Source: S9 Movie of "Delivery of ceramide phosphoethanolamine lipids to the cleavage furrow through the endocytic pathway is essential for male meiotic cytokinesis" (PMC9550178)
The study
The authors ask what CPE does in Drosophila spermatogenesis. They use cpes null mutants, which lack the enzyme that makes CPE and whose males are sterile, and film germ cells isolated from dissected testes.

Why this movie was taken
It shows an intact cpes mutant cyst (interconnected spermatocytes wrapped by somatic cyst cells) filmed in culture medium at meiosis I; control and rescue cysts were filmed for comparison. Green: tGPH, the GFP-tagged PH domain of Step (Steppke) under the alphaTub84B promoter, a reporter for the lipid PI(3,4,5)P3 at the plasma membrane. Feo-mCherry (Ubi-p63E promoter; presumably the red/orange channel): a central spindle marker, nuclear in interphase. The paper does not identify the bright orange clumps. Single panel, 3D view of a spinning disk confocal stack inside a bounding box. 37 frames, about 2 min apart; printed clock 0:00:00 to 1:11:54. Scale bar at lower left, its value hard to read.

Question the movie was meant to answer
In spermatocytes without CPE, where is the PI(3,4,5)P3 reporter over time, and how do the plasma membrane and the central spindle marker behave during meiosis I?

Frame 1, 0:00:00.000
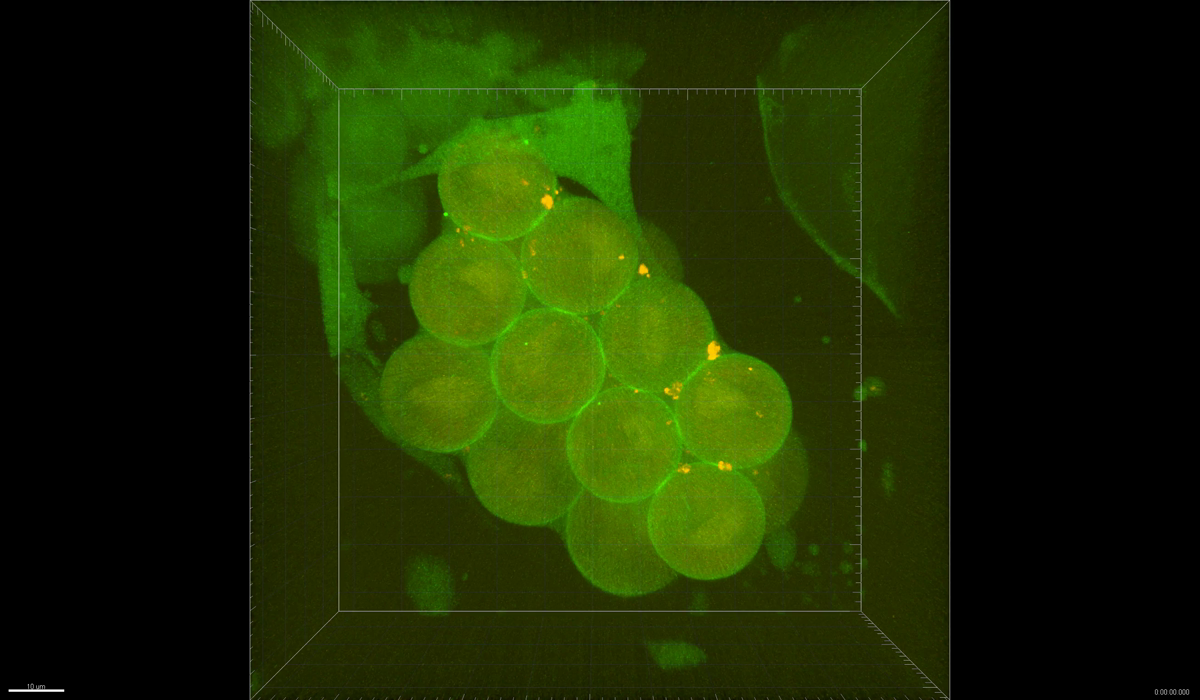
The system is a cyst of sister spermatocytes, which in Drosophila normally number 16, stay linked by cytoplasmic bridges and enter meiosis nearly together inside two somatic cyst cells. In a normal meiosis I, the spindle separates homologous chromosomes, then antiparallel microtubules bundle into a central spindle that, with peripheral microtubules, positions an actomyosin ring. The furrow needs added membrane and local phosphoinositide control to ingress and end as a stable bridge. These cells cannot make CPE, so the experiment asks whether PI(3,4,5)P3 stays properly placed and whether membrane and central spindle still work together.

At the start, the dozen or so visible spermatocytes are rounded and unfurrowed. tGPH outlines their plasma membranes, with much reporter still diffuse in the cytoplasm. The rim is stronger where cells touch, but two apposed membranes add their signals there, so this need not mean PI(3,4,5)P3 enrichment. Feo-mCherry forms only broad, faint central patches, some elongated, and no compact midzone band. The cells are therefore before anaphase, probably between late prophase and metaphase; without a chromosome marker I cannot stage them more finely. Strongly labelled tissue along one flank is probably somatic. The bright clumps at cell borders are unidentified and should not be read as central spindles.

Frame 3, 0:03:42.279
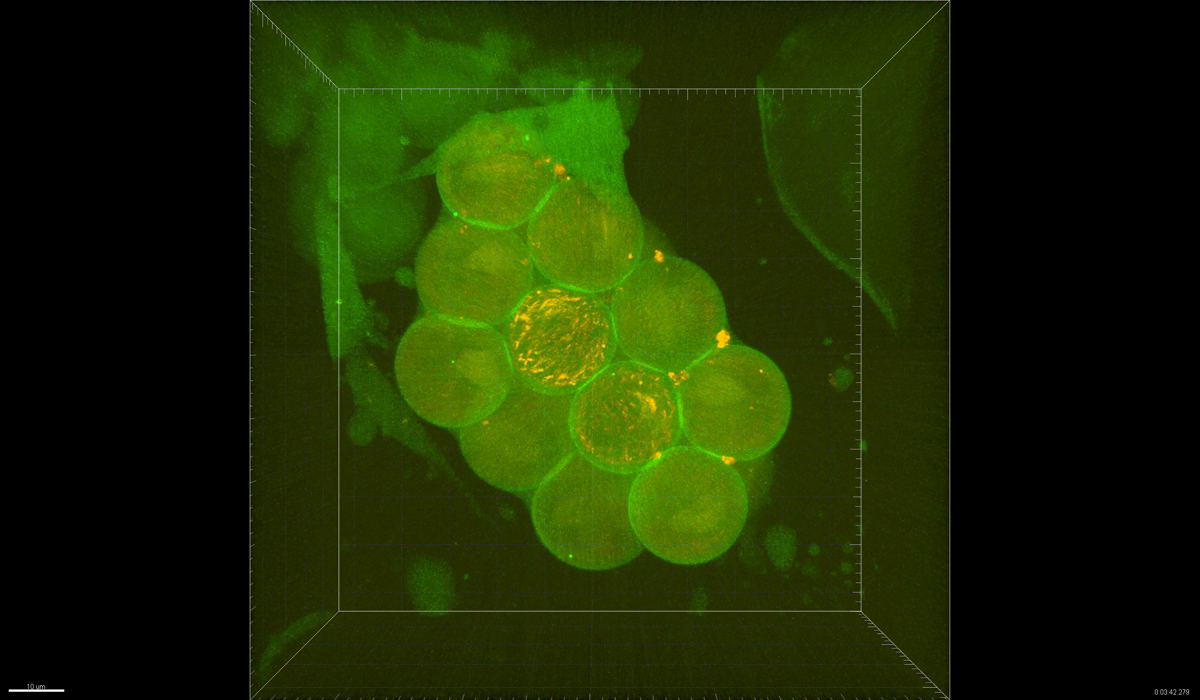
Two neighbouring spermatocytes in the middle of the cyst have probably entered anaphase I, because Feo has moved onto filaments there. Feo belongs to the PRC1 family, which bundles antiparallel microtubules; in other dividing cells, Cdk1 phosphorylation restrains these proteins until Cdk1 activity falls at anaphase onset. One cell shows faint streaks by about 2 minutes and a dense set of short, bright filaments by 3:42, while its neighbour follows more weakly. Their sisters keep only the diffuse central signal, so the switch is staggered, perhaps spreading through cytoplasmic bridges.

The filaments are scattered across each cell rather than gathered into an equatorial band. This could be an early stage before Feo concentrates at the midzone, a view along the spindle axis, or a mutant defect; it is too early to choose.

Neither cell has furrowed, and tGPH still surrounds the whole membrane without clear polar or equatorial bias. Several cell contacts have flattened, so their brighter rims may again reflect apposed membranes.

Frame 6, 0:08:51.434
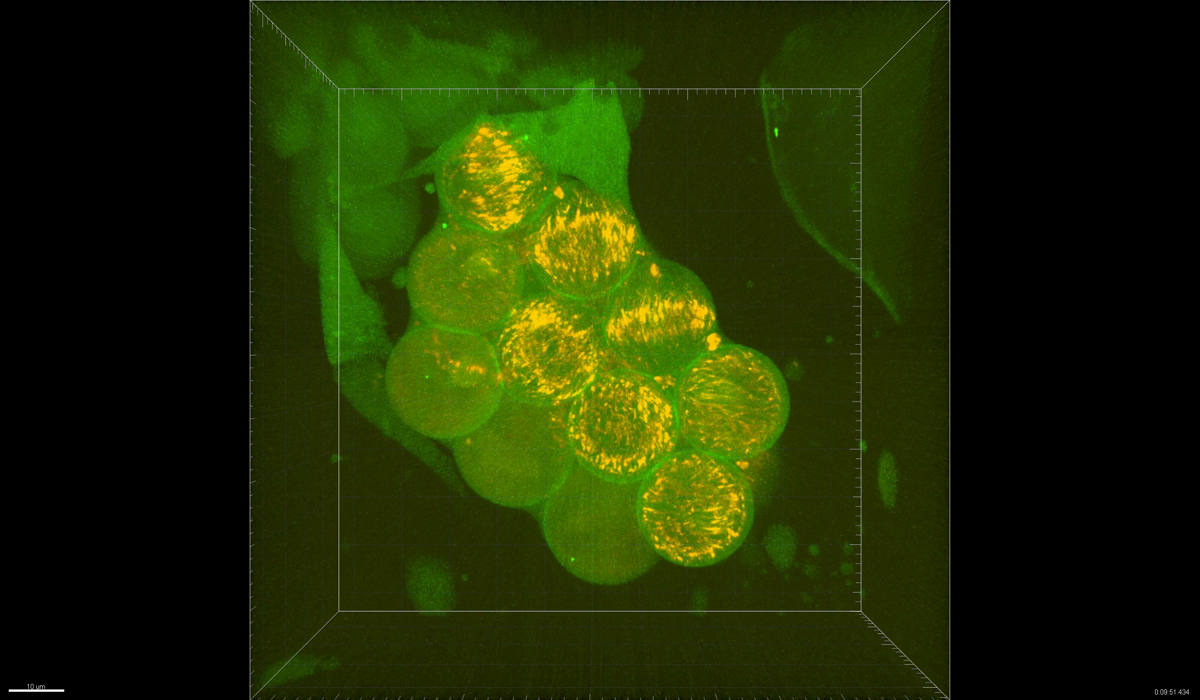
Anaphase onset has spread through much of the cyst. From the two central spermatocytes, Feo filaments appear next in the cells on one side, then in two at the far end of that side, while sisters on the opposite flank show only sparse patches or none. This gradient fits a mitotic-exit signal, perhaps falling Cdk1 activity, passing through cytoplasmic bridges, though bridges are not visible here.

The filaments also become organised. In the clearest side-on cell, faint parallel streaks gather within about 4 minutes into an equatorial belt, as expected if Feo concentrates where antiparallel microtubules overlap. Two neighbours are doing likewise. The early scatter is therefore at least partly a stage of assembly, and CPE loss does not prevent midzone formation. The central pair's hollow, ring-like arrays are probably the same belt seen nearer end-on, including peripheral microtubules.

No furrow has formed. tGPH still outlines the cells without clear equatorial or polar bias; several contact rims look weaker, possibly from reduced membrane apposition.

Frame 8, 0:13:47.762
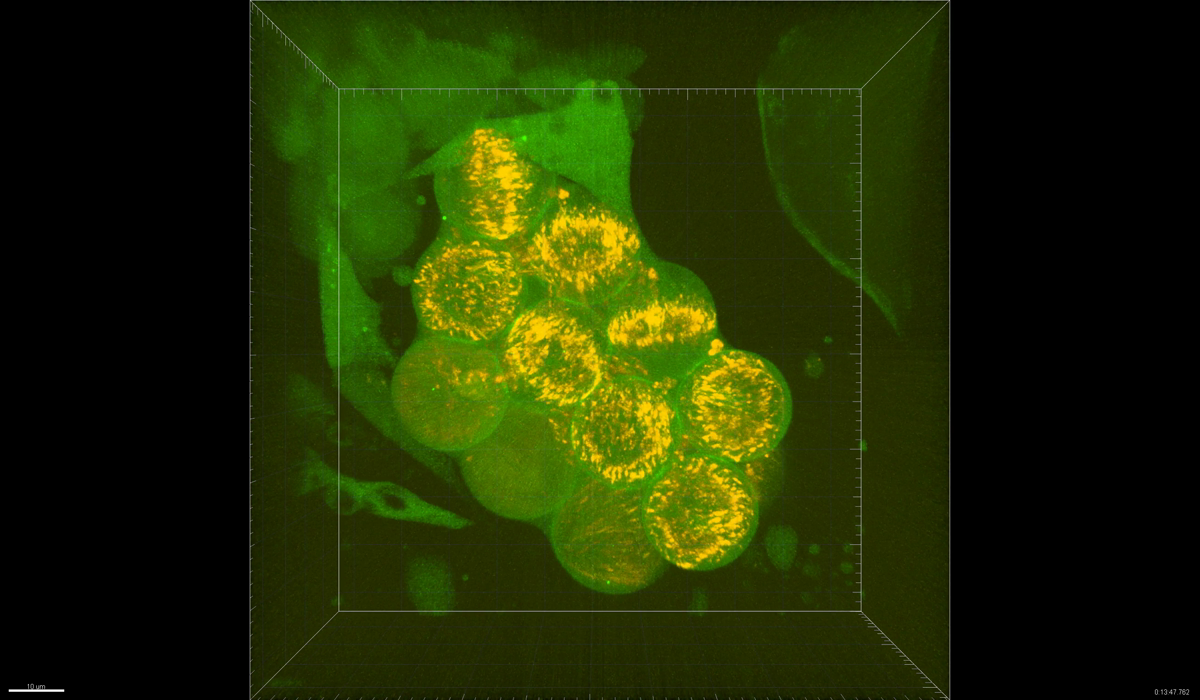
Mitotic exit is still spreading, now into the lagging flank. A spermatocyte that had only sparse Feo patches grows short filaments all over by about 11:48, and by 13:47 these form a dense, open-centred array; another lagging cell at the far end shows its first fine streaks. Two sisters between them still lack a filament array, so the wave is not a simple sweep, though bridge connections need not follow the visible neighbour order.

In earlier cells, the central spindle is compacting. The clearest side-on belt has narrowed along the spindle axis and now looks like a tilted hollow ring, supporting the earlier view that ring-like arrays are belts seen nearer end-on. Feo is probably concentrating on overlaps near the cortex as well as inside.

The belts still span nearly the full cell width, with no clear furrow. Equatorial assembly is therefore ahead of ingression, but this delay alone does not show failure. tGPH still follows the membrane; short brighter stretches beside some belts lie at cell contacts, so equatorial PI(3,4,5)P3 enrichment remains uncertain.

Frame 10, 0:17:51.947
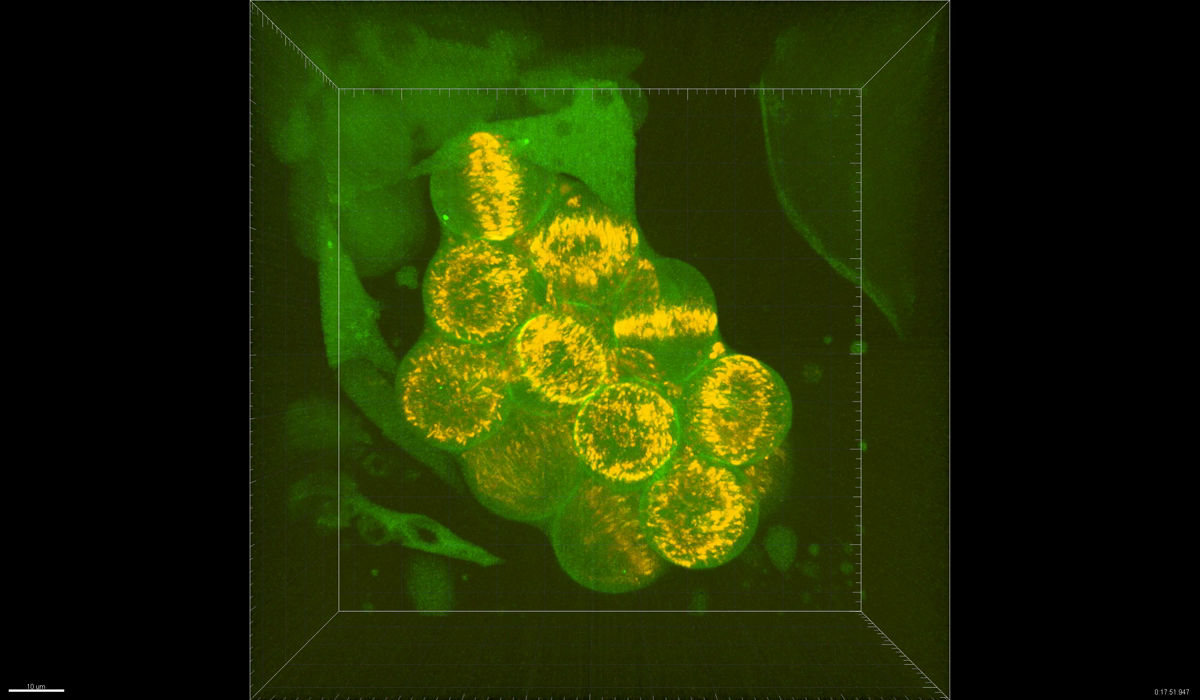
The last two lagging spermatocytes have now released Feo onto microtubules, so every clearly visible sister appears to have left metaphase, over roughly 15 minutes. One goes from sparse patches to radial streaks by about 15:54, then to short filaments concentrated near its periphery. Its neighbour has only fine fibres by 17:51, and the late cell at the far end is gathering its streaks into a loose band. Late cells thus repeat the earlier sequence, making a timing difference more likely than a block.

In the leading side-on cell, the belt has narrowed along the spindle axis into a nearly straight plate, partly perhaps because its tilt changed. Feo bundling is clearly progressing, yet the belt still reaches both sides of the cell, so ingression there is minimal. The upper central cell may be slightly ahead: the long axis of its tilted ring shortens by roughly 7% in 4 minutes, which tilt alone would not do, so its equator has probably just begun to constrict.

tGPH now forms a sharper rim around two central ring-bearing cells. This could be equatorial PI(3,4,5)P3 or extra membrane seen down the spindle axis, but contacts with neighbours also contribute.

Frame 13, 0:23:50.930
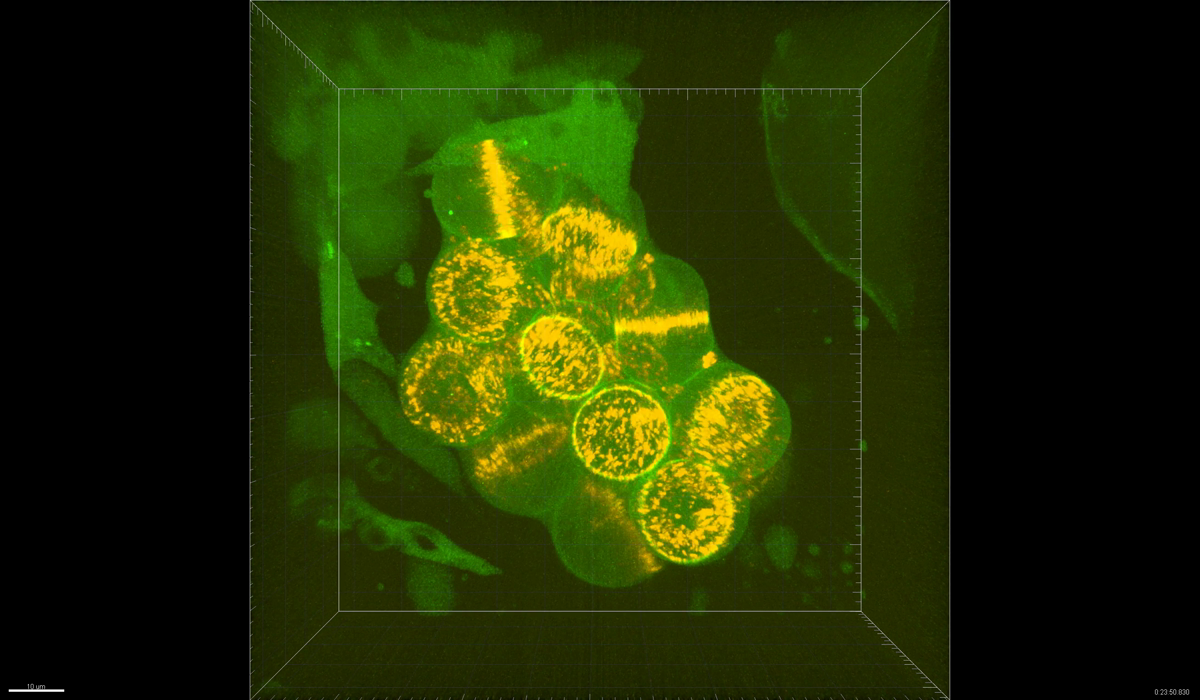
Furrow ingression is now visible in several leading spermatocytes, but it is slow and shallow. The side-on plate sharpens into a thin line by about 20 to 22 minutes, shortens by about a tenth over the interval, and the cell surface dips slightly at its outer end. The two central end-on rings shrink by roughly 4 to 7%. In one outer cell the ring now lies inside the wider cell outline, as expected if the equator is narrower than the cell body behind it.

Feo has coarsened into clumps across the ring interior and joined into a nearly continuous peripheral rim, suggesting bundling of both interior and cortical microtubules. A sharp tGPH rim accompanies this, now also in that outer cell. Its inset position favours furrow membrane over neighbour contacts alone, but membrane seen edge-on would also look brighter, and the side-on cells lack clear equatorial enrichment.

The two late spermatocytes have gathered their fibres into bands, confirming delay, not arrest. Without CPE, midzone compaction proceeds; whether the furrow can advance remains open.

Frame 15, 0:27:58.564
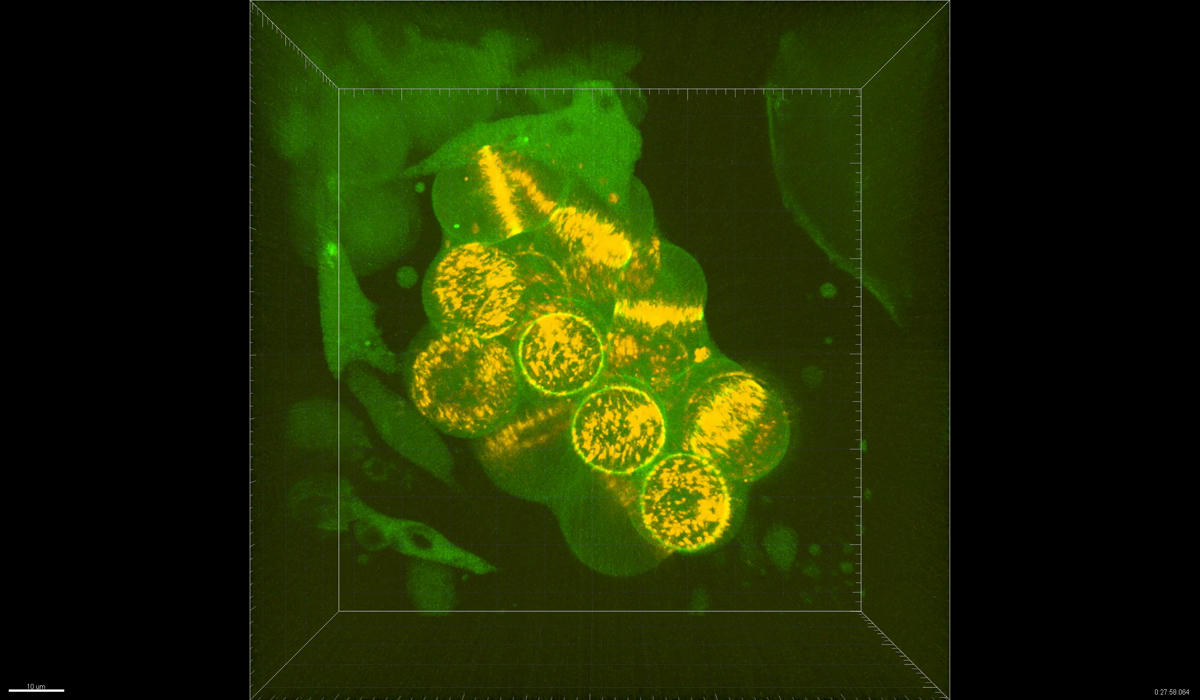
Furrow ingression continues, but only creeps. Over about 4 minutes, the side-on plate shortens by roughly 5%, and the two lower end-on Feo rings narrow by a similar amount. The upper central ring becomes rounder as it tilts to face us, but its long axis also shortens by about 5%, so its equator is constricting too. The actomyosin ring is therefore probably contracting, yet the equator remains wide and no cell has a deep cleft. At a comparable time after Feo appeared, roughly 25 minutes, a side-on belt in the control cyst filmed for comparison was down to about 60% of its early width, whereas this plate still keeps about 80%, so ingression here is probably too slow. Since midzones are well bundled, their absence cannot explain this; limited membrane supply or ring contraction remain possible.

tGPH now forms a smooth, sharp rim around three end-on rings. The side-on cell also has small bright points at both plate ends, beside a slight surface dip. This modestly strengthens the case for PI(3,4,5)P3 at the furrow, though overlap with Feo and neighbouring membranes leaves it unproven.

Some spermatocytes seem to tilt, so their filled or broader belts need not mean new assembly. The late flank cell still has loose peripheral filaments, remaining behind its sisters.

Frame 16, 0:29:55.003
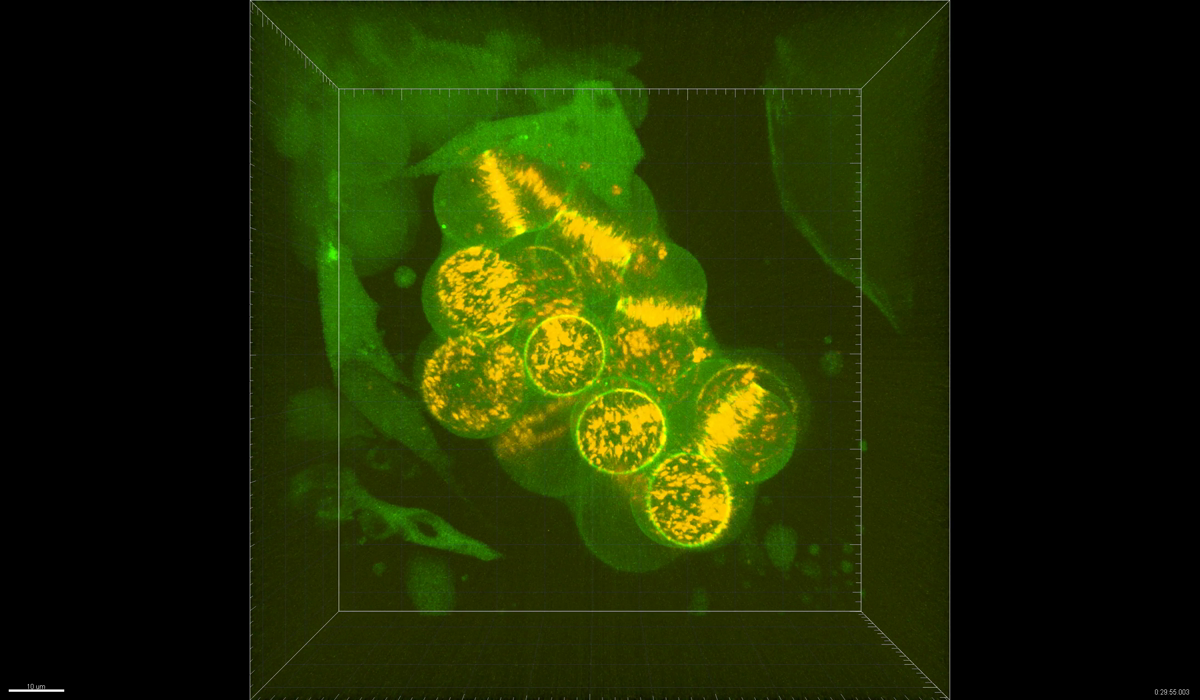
The leading spermatocytes keep constricting slowly. The side-on plate and all three end-on Feo rings narrow by roughly 3 to 5% in 2 minutes. Because views from different angles agree, real ingression is more likely than tilt alone. A shallow notch is now clearer at the plate's outer end, and the lowest ring sits further inside its cell outline, yet every equator remains wide.

tGPH now makes a better case for PI(3,4,5)P3 at the furrow. Bright points mark the plate ends in more than one side-on cell, and the ring rims are much sharper than the faint polar outlines of the same cells. Edge-on membrane and Feo overlap could still contribute.

Feo stays bundled inside and along the rims, with no sign of midzone collapse. The late flank cell still has an open-centred array, so it remains behind its sisters.

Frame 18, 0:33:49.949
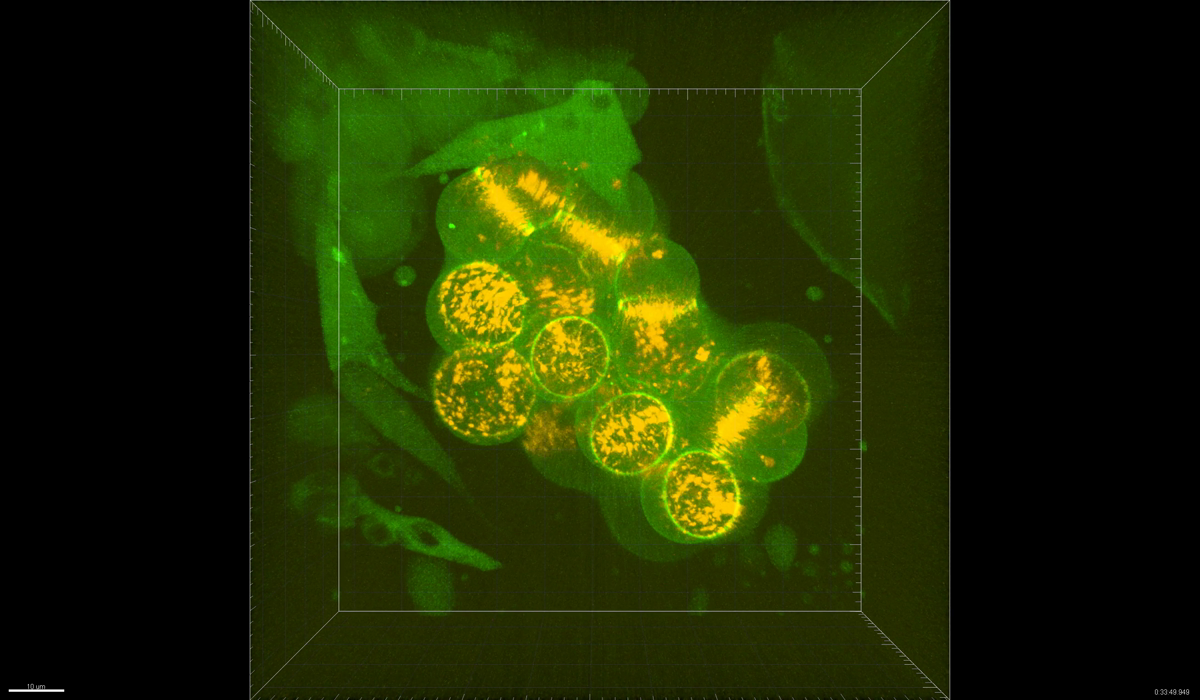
The leading spermatocytes keep ingressing at about the same slow pace. Over 4 minutes, the side-on midzone and the two lower end-on Feo rings narrow by roughly 7 to 10%, while the upper central ring changes little. Both lower rings now sit clearly inside a wider cell outline, and the notch beside the side-on plate is deeper, so the equator is really constricting. Still, no cell has a deep cleft.

tGPH now makes the strongest case yet for PI(3,4,5)P3 at the furrow: short bright stretches flank the side-on plate and cap another belt, extending beyond the densest Feo, so channel overlap is a weaker explanation. Edge-on or folded membrane could still add brightness.

Inside the rings, Feo is clumping unevenly, and the upper central cell has fine filaments running from its clumps toward the rim. Microtubules therefore probably still link midzone and cortex. The late flank cell has coarser clumps around an open centre, with little narrowing.

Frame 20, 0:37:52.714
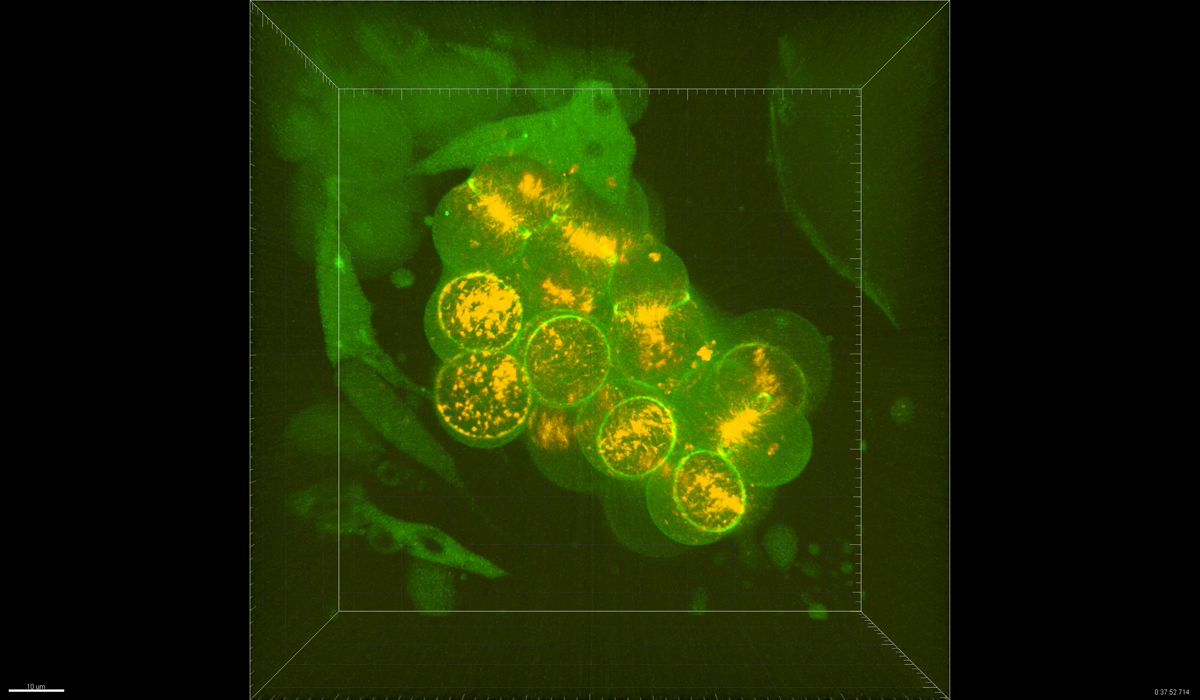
The furrow and central spindle are starting to come apart in the leading spermatocytes. In the side-on cells, Feo draws in toward the middle of the midzone and its ends fray, while the tGPH points that flanked it stay almost as far apart, leaving gaps between bundles and membrane. The peripheral overlaps are probably being lost or pulled inward faster than the furrow ingresses. The tGPH point at the clearest notch brightens to about twice the free outline of the same cell just as Feo there thins, so channel overlap is now an unlikely explanation for the equatorial signal.

The upper central spermatocyte goes further: its tGPH ring widens steadily by about 10%, and Feo inside breaks into sparse, faint dots. Its furrow is probably regressing, although tilt could contribute. Brighter Feo in neighbours argues against general bleaching.

Its sisters are not in step. The lowest ring narrows by a further 6% or so, and both flank cells shrink by roughly 3 to 5% and gain smoother tGPH rims, so the late cell has probably begun ingressing.

